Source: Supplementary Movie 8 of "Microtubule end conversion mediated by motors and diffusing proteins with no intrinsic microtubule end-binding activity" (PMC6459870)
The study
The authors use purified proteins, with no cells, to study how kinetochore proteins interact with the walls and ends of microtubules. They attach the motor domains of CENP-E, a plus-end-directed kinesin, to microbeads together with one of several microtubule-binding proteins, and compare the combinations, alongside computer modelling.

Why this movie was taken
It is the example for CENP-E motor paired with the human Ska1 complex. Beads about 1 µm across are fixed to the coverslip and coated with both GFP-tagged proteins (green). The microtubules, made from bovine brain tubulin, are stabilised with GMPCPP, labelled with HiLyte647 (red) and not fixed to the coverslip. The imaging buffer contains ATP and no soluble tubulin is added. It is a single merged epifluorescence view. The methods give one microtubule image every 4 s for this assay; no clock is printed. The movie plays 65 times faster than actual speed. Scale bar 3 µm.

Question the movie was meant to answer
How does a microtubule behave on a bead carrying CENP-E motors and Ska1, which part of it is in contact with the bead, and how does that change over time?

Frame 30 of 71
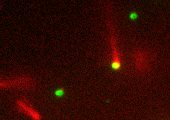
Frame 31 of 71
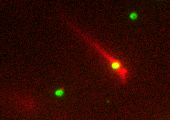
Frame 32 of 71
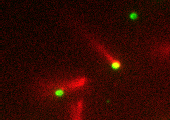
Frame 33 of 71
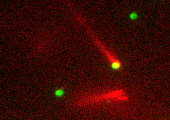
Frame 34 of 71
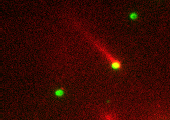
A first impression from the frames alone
The end contact behaves as a soft spring-loaded hinge, not a free swivel. Seen: after arrival the polymer keeps turning, but in nearly every sampled frame it stays within about 15° of one mean direction. The exceptions are brief excursions near frames 27-30. It returns to this direction repeatedly for about 170 s. Established physics: a rough estimate for a 10 µm rod pivoting freely at one end in water is about 12° rms per 4 s and several tens of degrees over 170 s. Single swings therefore look thermal, but their failure to accumulate does not. Inference: the links supply a restoring torque. By equipartition, a spread of 8-10° gives a torsional stiffness of order 150-200 pN nm per radian, and the implied relaxation time of several seconds fits the fast returns. A single flexible tip link should not do this. Several spaced links or a short wall overlap would. The notes stress free swivelling and mention restraint only in passing.

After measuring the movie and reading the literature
Captured microtubule end keeps a preferred direction
In one movie, a microtubule caught by its end on a protein-coated bead kept wagging but returned within seconds to about the same direction for three minutes, as on a soft hinge; what supplies the restoring force was not tested.

What was not tested comes first: link number, overlap, tilt and flow were not measured, and there is one Ska1 microtubule and no motor-only comparison. The cause below is inferred.

A microtubule carried across a CENP-E/Ska1 bead is held by its trailing end for three minutes and then released. The first reader said that it swings about a preferred direction instead of wandering.

For this microtubule (1 of 1) that is correct. Over frames 24-68 the angle has mean 128.6° and SD 9.8° (7.0° after frame 31), and 41 of 45 frames lie within 15° of the median. The displacement is as large after one frame as after thirty, and a random walk is rejected. Bead drift and tracking error are negligible. The large excursion in frames 29-30 coincides with loose microtubules passing, one beside the bead.

In the two other movies measured, 9 of 10 held segments spread less than a free walk would, but only 4 are flat; 5 creep slowly and 1 is unconfined. In Movie 2 one microtubule swung about 75° as its end arrived and then fluctuated around the new direction. The preferred direction is thus neither universal nor permanent.

A steady flow is an unlikely aligner: the long arm pointed south-east before arrival and north-west after it, on nearly one axis, and microtubules in Movie 2 point different ways at the same time. A changing flow remains possible.

Several links along a short stretch of wall would supply a restoring torque, and the paper's model already has spring-like links and a 20-40 nm overlap. Guidance by the bead surface is not excluded. The first reader's stiffness and timing do not hold as given: the polymer is about 13 µm, and lying flat it should move less per frame and relax more slowly than seen. Upward tilt would reconcile this but raises the stiffness severalfold.

Contact loosened on arrival in 2 of 3 microtubules followed, not in the EB1 one's first hold. A longer free arm or tilt may explain part of it.

The text, Methods and Figs 2 and 5 report no angles, and the model is one-dimensional; other figures and supplementary figure pages were not opened. The nearest paper opened found free Brownian pivoting at the yeast spindle pole. Restraint by several links is expected physics, so this is a new case of a known kind. Deciding tests: many beads, faster frames, varied Ska1 density, motor-only beads, measured flow and tilt.

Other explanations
1. Steric guidance by the bead surface or a cleft, alone or with links, about 18%. For: the fitted line passes a constant 1.7 px to one side of the bead centre and the plus end sits about 3 px past it, though colour-channel offset could contribute. Against: one wall limits one side only. Not testable from a single projection.
2. Flow alignment, about 12%. For: only about 1-2 µm/s would give the same torque (estimate); loose microtubules drift through. Against: the axis persisted while the long arm reversed; in Movie 2 held microtubules point to 329°, 194° and 149° in overlapping frames, the first and last being opposite directions on one axis. This excludes one steady uniform flow in Movie 2 only, and the 149° segment may have been partly side-on. Flow was not measured; changing flow may cause some of the wagging.
3. Free pivot on one flexible link, about 5%. For: single swings are of thermal size. Against: a free rod should spread 60-88°; random walk rejected.
4. Some other unseen contact or mixture, about 5%.
5. Tracking or display artefact, <2%. The same tracker reports the 75° swing and the unconfined Movie 2 B segment, so it can detect non-confinement. Those are directed turns; no freely pivoting microtubule was available as a control.

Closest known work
Nearest opened: PMC4863148 (passages read). Fission-yeast microtubules (about 1.5 µm) pivot about the spindle pole body; mean squared angular displacement grows roughly linearly and is read as a free joint. Same measurement, opposite result, different anchor.
PMC4127178 (passages read): review of pivoting; the passages returned show no restoring stiffness at a kinetochore-protein contact.
PMC8233940 (abstract opening only, a check, not opened): orientational fluctuations of two stiff blocks with a soft hinge; same logic, DNA nanotubes.
PMC9675032 (abstract opening only, checks, not opened): Ndc80 stiffness at microtubule ends under pulling force, not rotation.
From memory, not found in PMC: a microtubule swivels on a single kinesin while several motors fix its direction. If right, it covers the principle; it is a lead, not a test.
Left as new: an angular plateau of one end-held microtubule on a CENP-E/Ska1 bead, with similar behaviour in some Ndc80 and EB1 holds.

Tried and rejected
- Drift, duplicate frames, tracking noise: rejected.
- Unconfined rotation of the main microtubule: rejected.
- Loose microtubules as flow tracers: could not be matched between frames; no flow speed claimed.
- A precise stiffness: withdrawn, tilt unknown.
- Overlap length from end position: not resolvable.
- First polar maps of Movie 2 used wrong bead coordinates, redone. The Movie 2 C track after frame 117 jumps to another filament and was dropped.
- A general claim that held ends have a fixed direction: dropped, since 1 of 10 other segments is unconfined and 5 creep.

